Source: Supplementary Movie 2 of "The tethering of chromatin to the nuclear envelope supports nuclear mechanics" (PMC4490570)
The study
The authors image the nuclear envelope in living fission yeast (S. pombe), which has no lamins, and measure nuclear shape over time in wild type and in strains lacking inner nuclear membrane proteins that contribute to chromatin tethering.

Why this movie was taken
It shows one nucleus of a heh1Δ cell, lacking the inner nuclear membrane protein Heh1 (Lem2). Cells analysed were in G2. Right: three z-slices (labelled z stack 8, 7, 6; 0.4 µm apart) about the centre of the nucleus; grey is Cut11-GFP, a nuclear pore membrane protein marking the envelope; the red line is the computer-fitted contour. Left: 3D rendering of that contour; colours show deformation size, 0 to 200 nm. In the paper's analysis, fluctuation means the difference from the time-averaged radius; top and bottom caps are reconstructed less reliably. Images every 2.5 s, stated total 5 min; the file has 86 frames, fewer than expected, and no clock. Scale bar 1 µm (slices only).

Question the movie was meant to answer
Does the shape of this nucleus change over time, and if so where, how much and for how long?

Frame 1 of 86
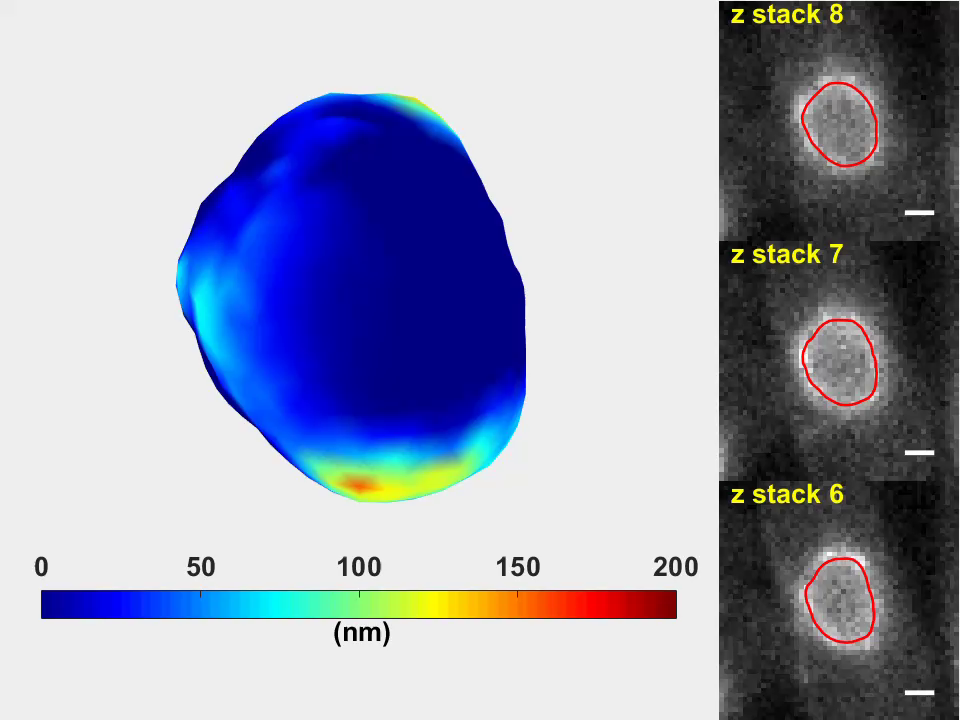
The subject is the nucleus of a living G2 fission yeast cell, a double membrane studded with pores and enclosing the chromosomes. *S. pombe* has no lamins, so the envelope lacks the stiff meshwork that supports animal nuclei. From other work, chromatin linked to inner membrane proteins helps support it, while cytoplasmic microtubule bundles attached to the envelope push on it as they grow against the cell ends [PMC6829894]. This cell lacks Heh1 (Lem2), which helps hold chromatin, notably centromeres and telomeres, at the envelope [PMC6829894]. The movie tests whether a nucleus with fewer such tethers keeps its shape or yields to internal and external forces.

At this moment the envelope is intact and closed: Cut11 forms a rim in all three slices around a clearly elongated nucleus, about 3.1 by 2.5 µm at mid-plane. Its fitted surface is uneven. One end is displaced by about 100 to 150 nm and one flank by about 50 to 75 nm, while most of the visible face, probably the z-cap, is near zero. The displaced end lies on the outline that the slices also cut, so it is not merely a poorly reconstructed cap. The scale starts at zero, so an inward-lying membrane would look the same as a resting one. A single time point cannot show whether these are lasting features or passing fluctuations, nor whether microtubules or chromatin cause them.

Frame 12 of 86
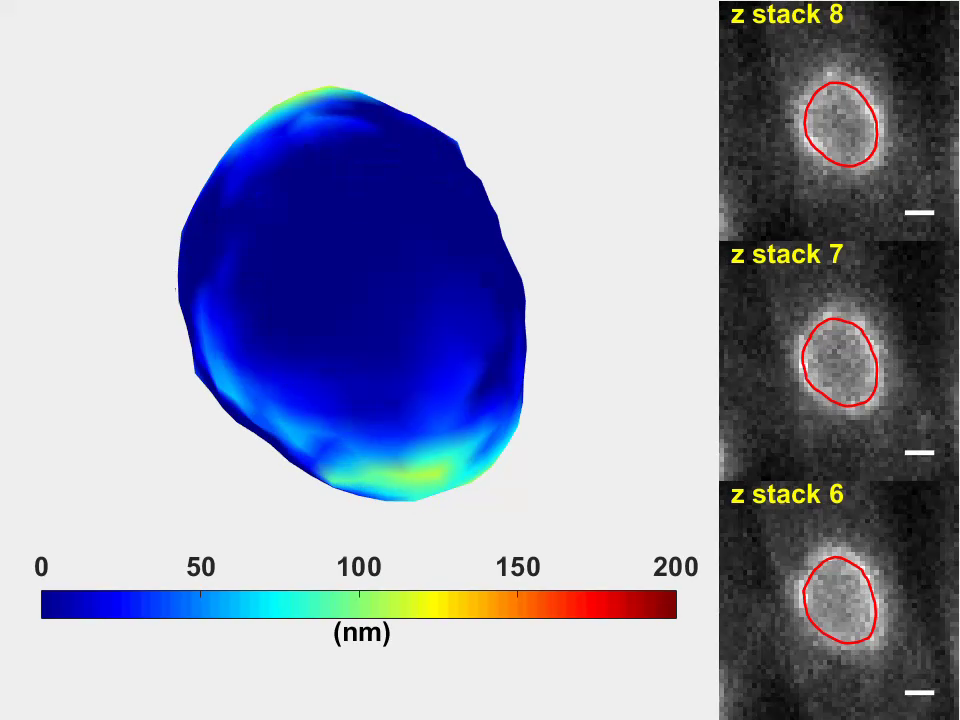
The envelope keeps its first end pushed outward while other sites flicker, and the nucleus as a whole keeps its size and elongated form. The end already displaced at the start swings in height, from about 150 nm to nearly 200 nm at one time point and down to about 80 nm, but it is never flat, and the Cut11 contours in the slices stay outside their average there. This is therefore a lasting displacement of about half a minute at the nominal rate, not a series of separate recoveries. The 200 nm peak comes with a weak band over the whole visible face, so its excess may be axial shift or cap fitting.

Elsewhere the changes are brief. The opposite, second end jumps to about 160 nm and halves by the next time point. The flank raised at the start flares to about 120 to 140 nm in some frames and falls to 50 to 60 nm in others, but the mid-plane contours hardly move outward there, so this flicker is weakly supported. One flank is instead drawn in by roughly 40 to 100 nm in the slices, which the zero-based scale hides.

One raised end and a drawn-in flank together describe an elongated nucleus as much as a local bulge. A steady microtubule push could hold that shape, with chromatin another candidate, but neither is labelled.

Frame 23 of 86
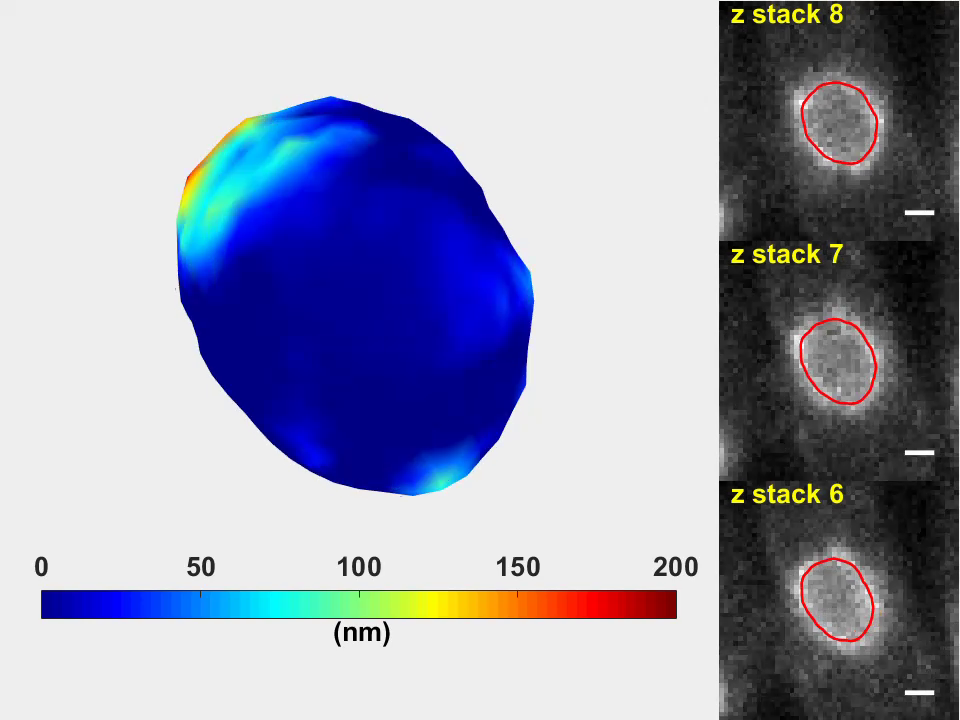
The envelope gives up its long-held first end, and a single bulge takes over on one shoulder of the second end. The first end still reaches about 140 nm early in this stretch, then falls from about 100 nm to 30 and 15 nm within two frames and only partly rises again. The shoulder, on the side of the flank raised at the start, alternates between about 35 and 110 nm, then climbs to about 155 nm and stays near 110 to 155 nm for seven frames, some 15 to 18 seconds at the nominal rate. The fitted Cut11 rim there lies outside its average in the slices throughout.

The flanks between the two ends move the other way. The one beside the second end's other shoulder and the one diagonally across both lie about 50 to 140 nm inside their average at mid-plane, although the scale paints them as near zero. The nucleus is thus stretched along a slightly tilted axis rather than inflated at one spot.

A bulge that holds for many seconds with its flanks drawn in fits a sustained push, probably from a microtubule bundle, on an envelope poorly backed by tethered chromatin. Chromatin pressing outward remains possible, as neither is labelled. Persistence across frames and agreement between slices make fitting noise less likely.

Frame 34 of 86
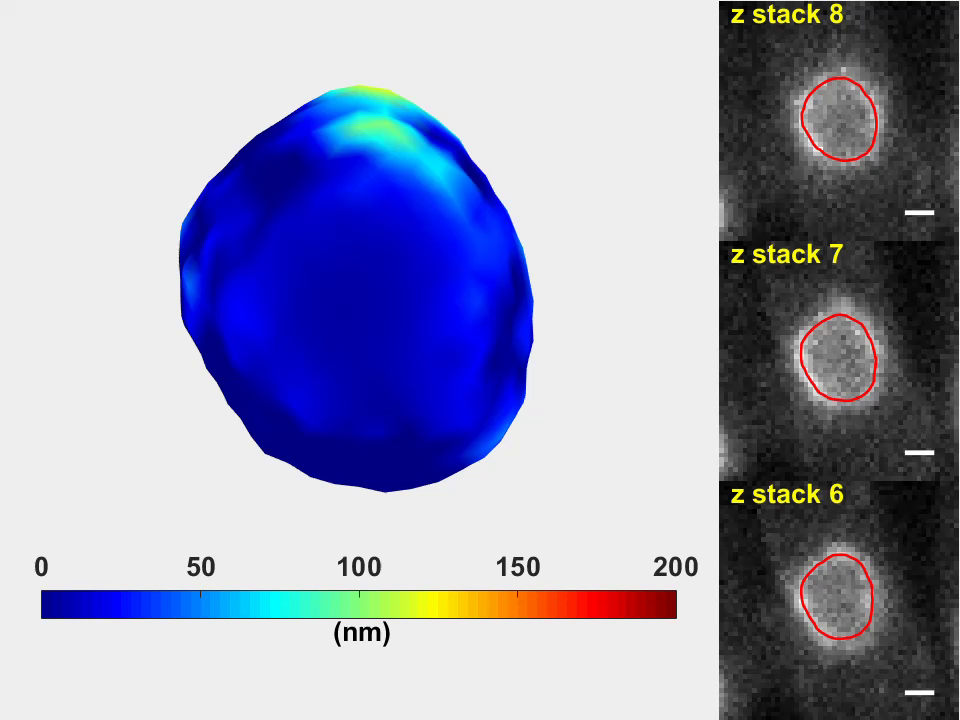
The envelope releases its shoulder bulge in two rounds, and the nucleus then becomes rounder. The shoulder falls from about 150 nm to roughly 40 nm within three frames, about 7.5 seconds at the nominal rate. It then rebuilds unevenly to about 150 nm, matched by an outward rim in the slices, and drops to about 65 nm in one frame; by now it is nearly flat. As it goes, the tip of the second end rises to about 130 to 140 nm for a frame or two. The first end flickers at about 100 to 120 nm over much of this time and then flattens too.

Around the final release the drawn-in flanks fill out. The one diagonally below the shoulder lies 70 to 100 nm inside its average for most of this stretch and returns to about zero over the last three frames, while the length-to-width ratio drops from about 1.25 to 1.17. Membrane and contents therefore seem to redistribute at nearly constant size, from a stretched form to a rounder one.

Fast loss, rebound and a second fast loss suggest an elastic envelope under a push that weakened, returned and ended. A microtubule bundle losing and regaining contact could do this, but chromatin motion or thermal fluctuation may contribute. Patches on the opposite flank coincide with the weak band over the visible face and have no match at mid-plane, so they carry little weight.

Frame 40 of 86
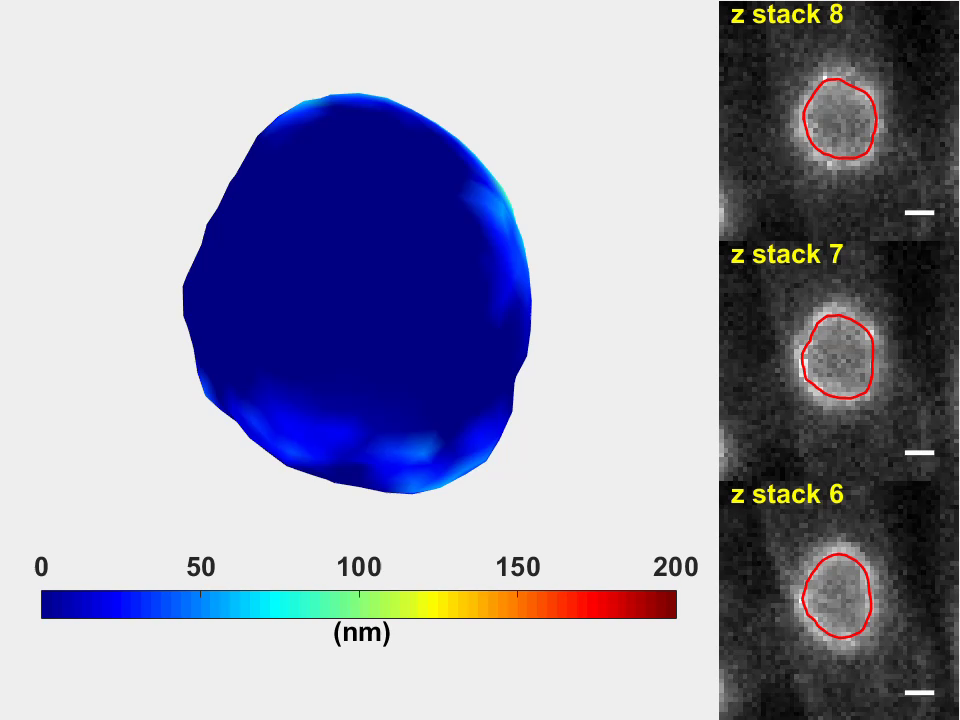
The heh1Δ envelope bulges again near the second end, but on its other shoulder, across the tip from the earlier sustained bulge. The tip subsides to about 80 nm and then rises with the new shoulder to about 120 to 140 nm over some 5 seconds at the nominal rate, where the slice contours also stand 50 to 85 nm outside their average. Both fall to about 40 to 80 nm by the last frame, leaving weak displacement along the flank. The first end reaches about 90 nm at the peak, also matched in the slices, so the nucleus briefly lengthens, whereas earlier its ends could move separately.

The shoulder that bulged before is now pulled in: the Cut11 contours there lie about 70 to 100 nm inside their average by the last frame, which the scale cannot register. The flank diagonally across is drawn in by a similar amount.

Outward displacement has therefore passed from one side of the second end to the other, and the old site has inverted. That is hard to reconcile with one fixed weak patch or one fixed attachment point. It fits better with a push that moves over the surface, a different microtubule bundle, or a slow tilt of the elongated nucleus; none of these is labelled.

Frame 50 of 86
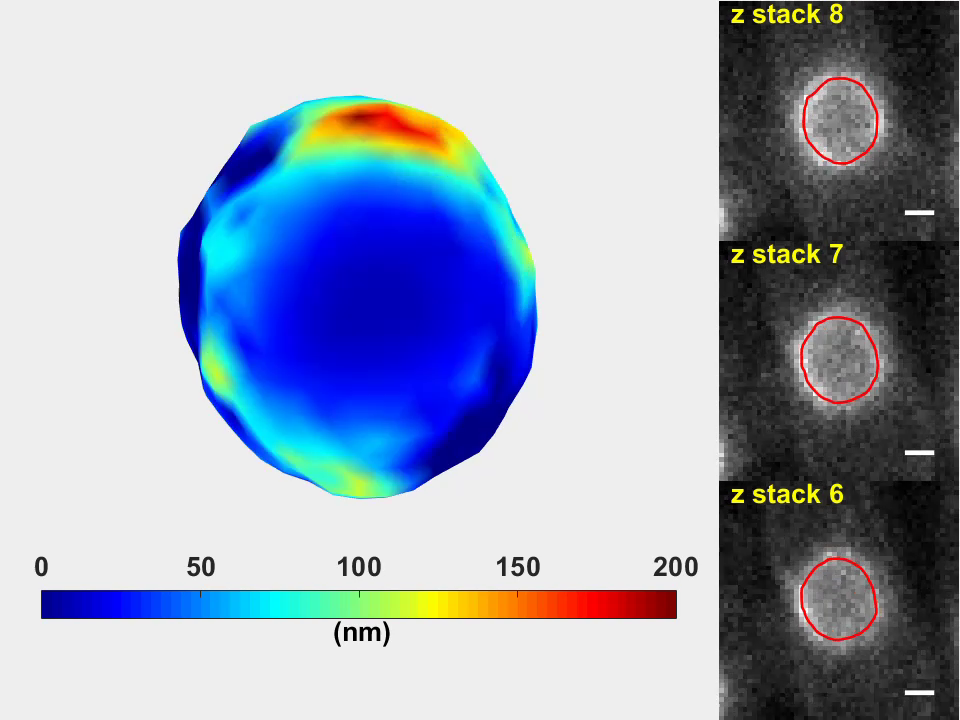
The heh1Δ envelope bulges again at this second shoulder, relaxes, then appears to swell more broadly. The shoulder rises from about 40 to 110 nm within two frames and then holds near 85 to 135 nm for six, about 12 to 15 seconds at the nominal rate, spreading down the flank before dropping to about 70 nm in one frame. Its rise and fall are about equally quick. Slices show the rim there 40 to 100 nm outside its average for most of that time.

The diagonally opposite flank shows a focal rise of about 120 nm that fades from the scale within two frames, but the slice contours stay about 50 to 75 nm outward there. A flank that had been drawn in early on has filled out, and the nucleus is now rounder, with a length-to-width ratio near 1.13. A microtubule push may account for the shoulder; the flank looks more like a gradual change of whole-nucleus shape.

The last change needs caution. The end reaches about 190 nm and a band around much of the visible face rises to 50 to 110 nm, while the mid-plane rim at that end stands only about 10 to 30 nm outward. The peak therefore probably lies outside these planes. Axial shift or poor cap fitting is likelier than a real swelling.

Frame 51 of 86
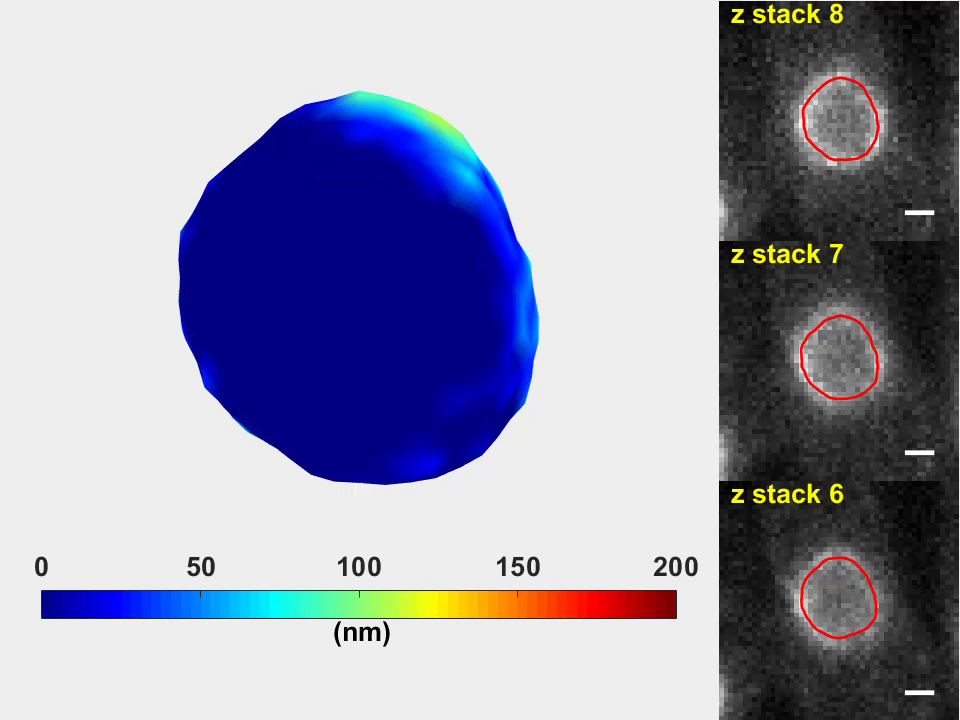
The heh1Δ nucleus loses the broad swelling within one frame, about 2.5 seconds at the nominal rate, leaving a weaker outward bulge at its recurrent shoulder. The band around the visible face falls to near zero while the mid-plane contours change only slightly. A real, uniform swelling and shrinkage this fast would need rapid volume change, so the band was more likely an axial shift or poor cap fit, and the 190 nm peak is doubtful too.

The smaller changes are only partly better supported. The recurrent shoulder keeps about 90 to 120 nm on the scale, with about 50 nm along the adjoining flank. The far end, the one displaced at the start of the movie, drops from about 110 nm to near zero, and its rim retracts by about 50 nm in the slices. In the same step the whole nucleus moves some 20 to 40 nm toward the bulging end. Part of the exchange between ends is therefore movement of the nucleus, and a local push, possibly by microtubules, is not needed to explain the remainder. The flank beyond the second end's old bulge is drawn in by about 45 nm at mid-plane, which this scale cannot show.

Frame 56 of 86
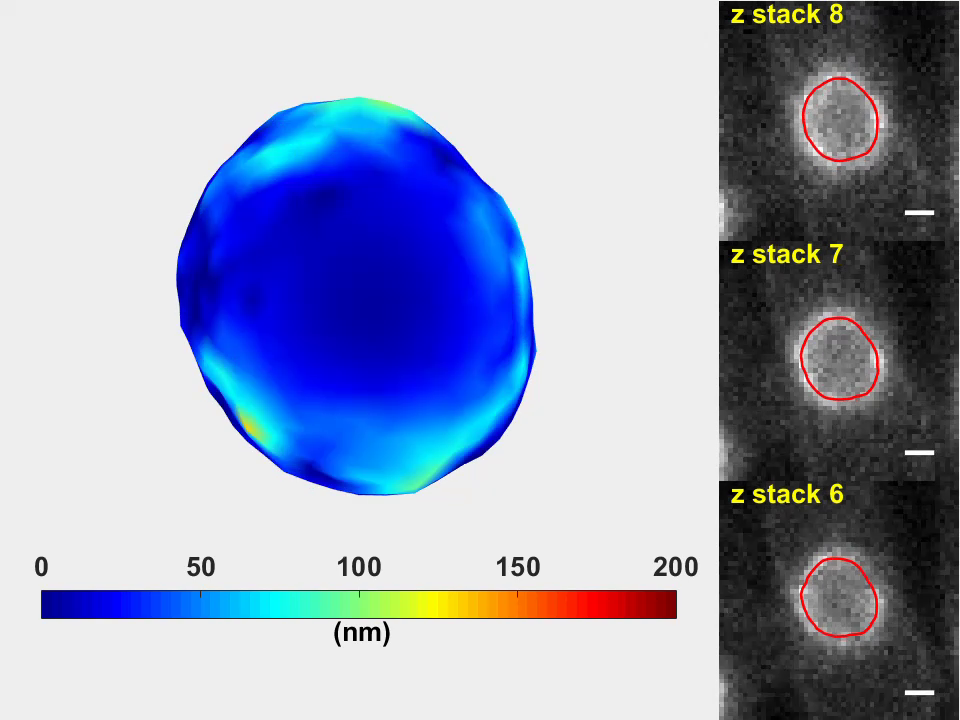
The heh1Δ envelope appears to let go of its recurrent bulge, but the nucleus itself is moving at the same time. The shoulder falls from about 110 nm to near zero within two frames, roughly 5 seconds at the nominal rate, and is still flat and slightly straightened now. Over those same frames the centre of the nucleus moves about 70 to 85 nm away from that shoulder, in the slices as well as in the rendered outline. With that movement removed, the local rim still retracts by only some 30 to 50 nm. A real but modest relaxation, carried on a shift of the nucleus or the whole cell, explains the change better than elastic recoil alone.

Displacement then appears at scattered sites instead of building at one. Only the tip beside the shoulder rises again, to about 80 to 95 nm. The neighbouring flank stays displaced more steadily, mostly 50 to 100 nm, while the far end reaches about 90 to 110 nm and part of the opposite flank peaks near 140 nm in the last frame alone. These fit weaker forces, such as chromatin motion, or fitting noise. The weak band around the visible face returns while the mid-plane contours only become slightly rounder, so axial shift or cap fitting remains likelier than whole-nucleus swelling.

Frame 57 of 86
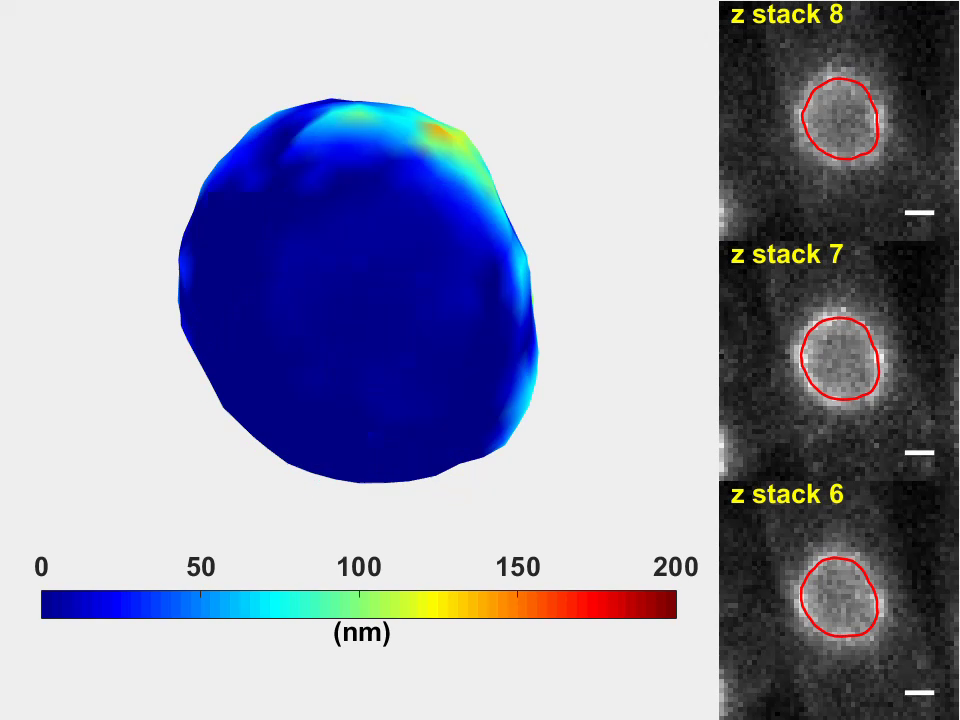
The heh1Δ envelope bulges again at its recurrent site, this time with almost no build-up. The shoulder, flat one frame ago, reaches about 140 to 150 nm within one step, nominally 2.5 seconds, while the adjoining end stays near 70 to 100 nm. At the same time the far end flattens from about 100 nm and its rendered outline retracts, and the 140 nm peak on the opposite flank vanishes, so that peak lasted only one frame.

From other work, wild-type fission yeast microtubules grow at 3.5 ± 1.2 µm per minute [PMC4154295], about 100 to 200 nm in this time, so a renewed push on weakly tethered membrane is fast enough. However, gain and loss lie on opposite sides, and the whole nucleus moves about 25 to 40 nm toward the shoulder in this step. With that shift removed, the slice contours advance by only about 15 to 25 nm at the shoulder, within their frame-to-frame scatter. A local push is therefore weakly supported, and whether the bulge persists is the real test. Loss of the weak band again supports a fitting origin.

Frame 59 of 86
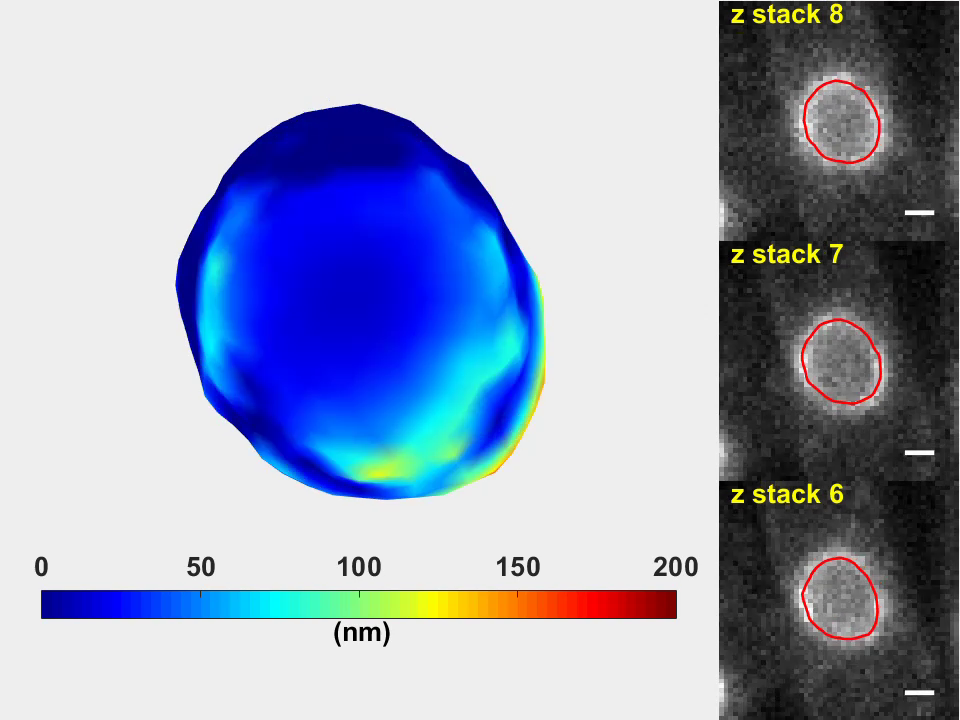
The heh1Δ nucleus moves bodily toward its far end, and this rather than a new bulge explains most of what changes. Over two frames, nominally 5 seconds, its centre shifts by about 90 to 120 nm along the long axis in both the slices and the rendered outline. The recurrent shoulder falls from about 145 nm to roughly 60 nm in one step and is near zero by the next, while the adjoining end holds about 90 nm briefly before flattening. Because the bulge failed the persistence test, a renewed microtubule push there is poorly supported.

The far end's side rises on the scale from about 70 to 100 to 145 nm. Measured from the nucleus's own centre, however, the rim there begins about 45 nm outward, drops below 20 nm, and returns to about 45 nm, so it gains nothing overall. The nucleus as a whole moving while keeping much of its shape could reflect microtubules pushing on the entire organelle, drift of the cell, or stage movement, and nothing here tells these apart. The band around the visible face also returns, making the 120 nm patch within it doubtful.

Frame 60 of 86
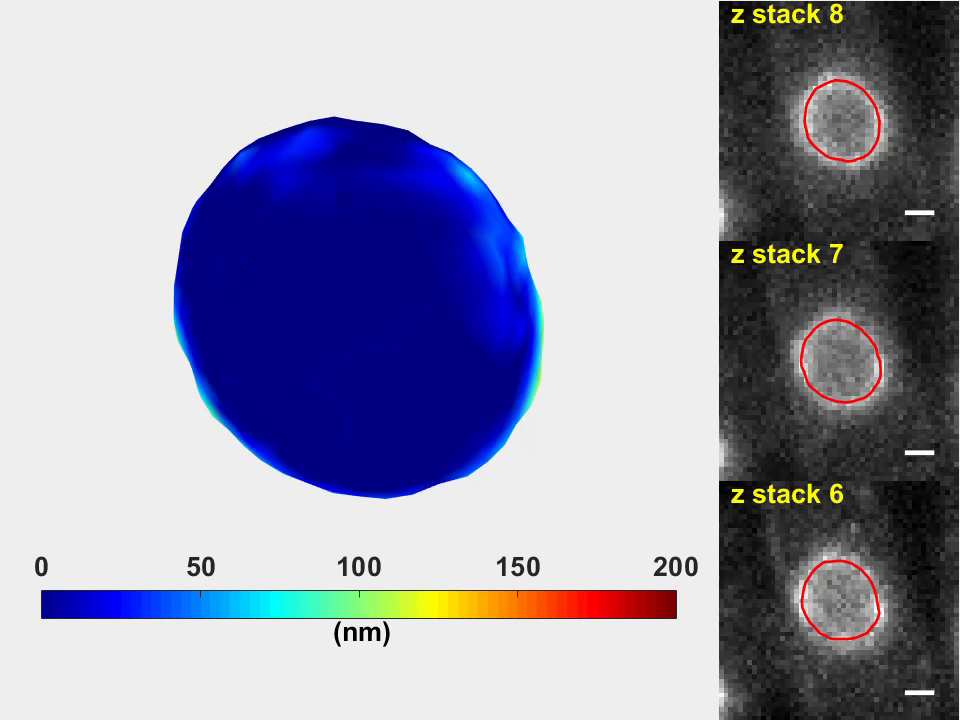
The heh1Δ envelope gives up its displacement at the far end's tip, keeps it along the adjoining flank, and becomes rounder. The tip falls from about 145 nm to roughly 50 nm and its rendered outline pulls in, but the flank beside it keeps about 90 to 100 nm, and the slice contours there stay outward by a similar amount. The peak at the tip therefore lasted one frame, while displacement of the flank persists. A lasting push on that flank, by microtubules or chromatin, remains possible.

Across the nucleus, the previously straight flank fills out to about 70 to 90 nm, and the mid-plane contours are about 40 nm fuller there. Because one side retracts as another advances, the envelope may be redistributing its shape at nearly constant volume, though the nucleus also moves some 20 to 40 nm toward the filling side in this step, which accounts for part of the exchange. The band and its 120 nm patch vanish in one step with little mid-plane change, again favouring a fitting origin.

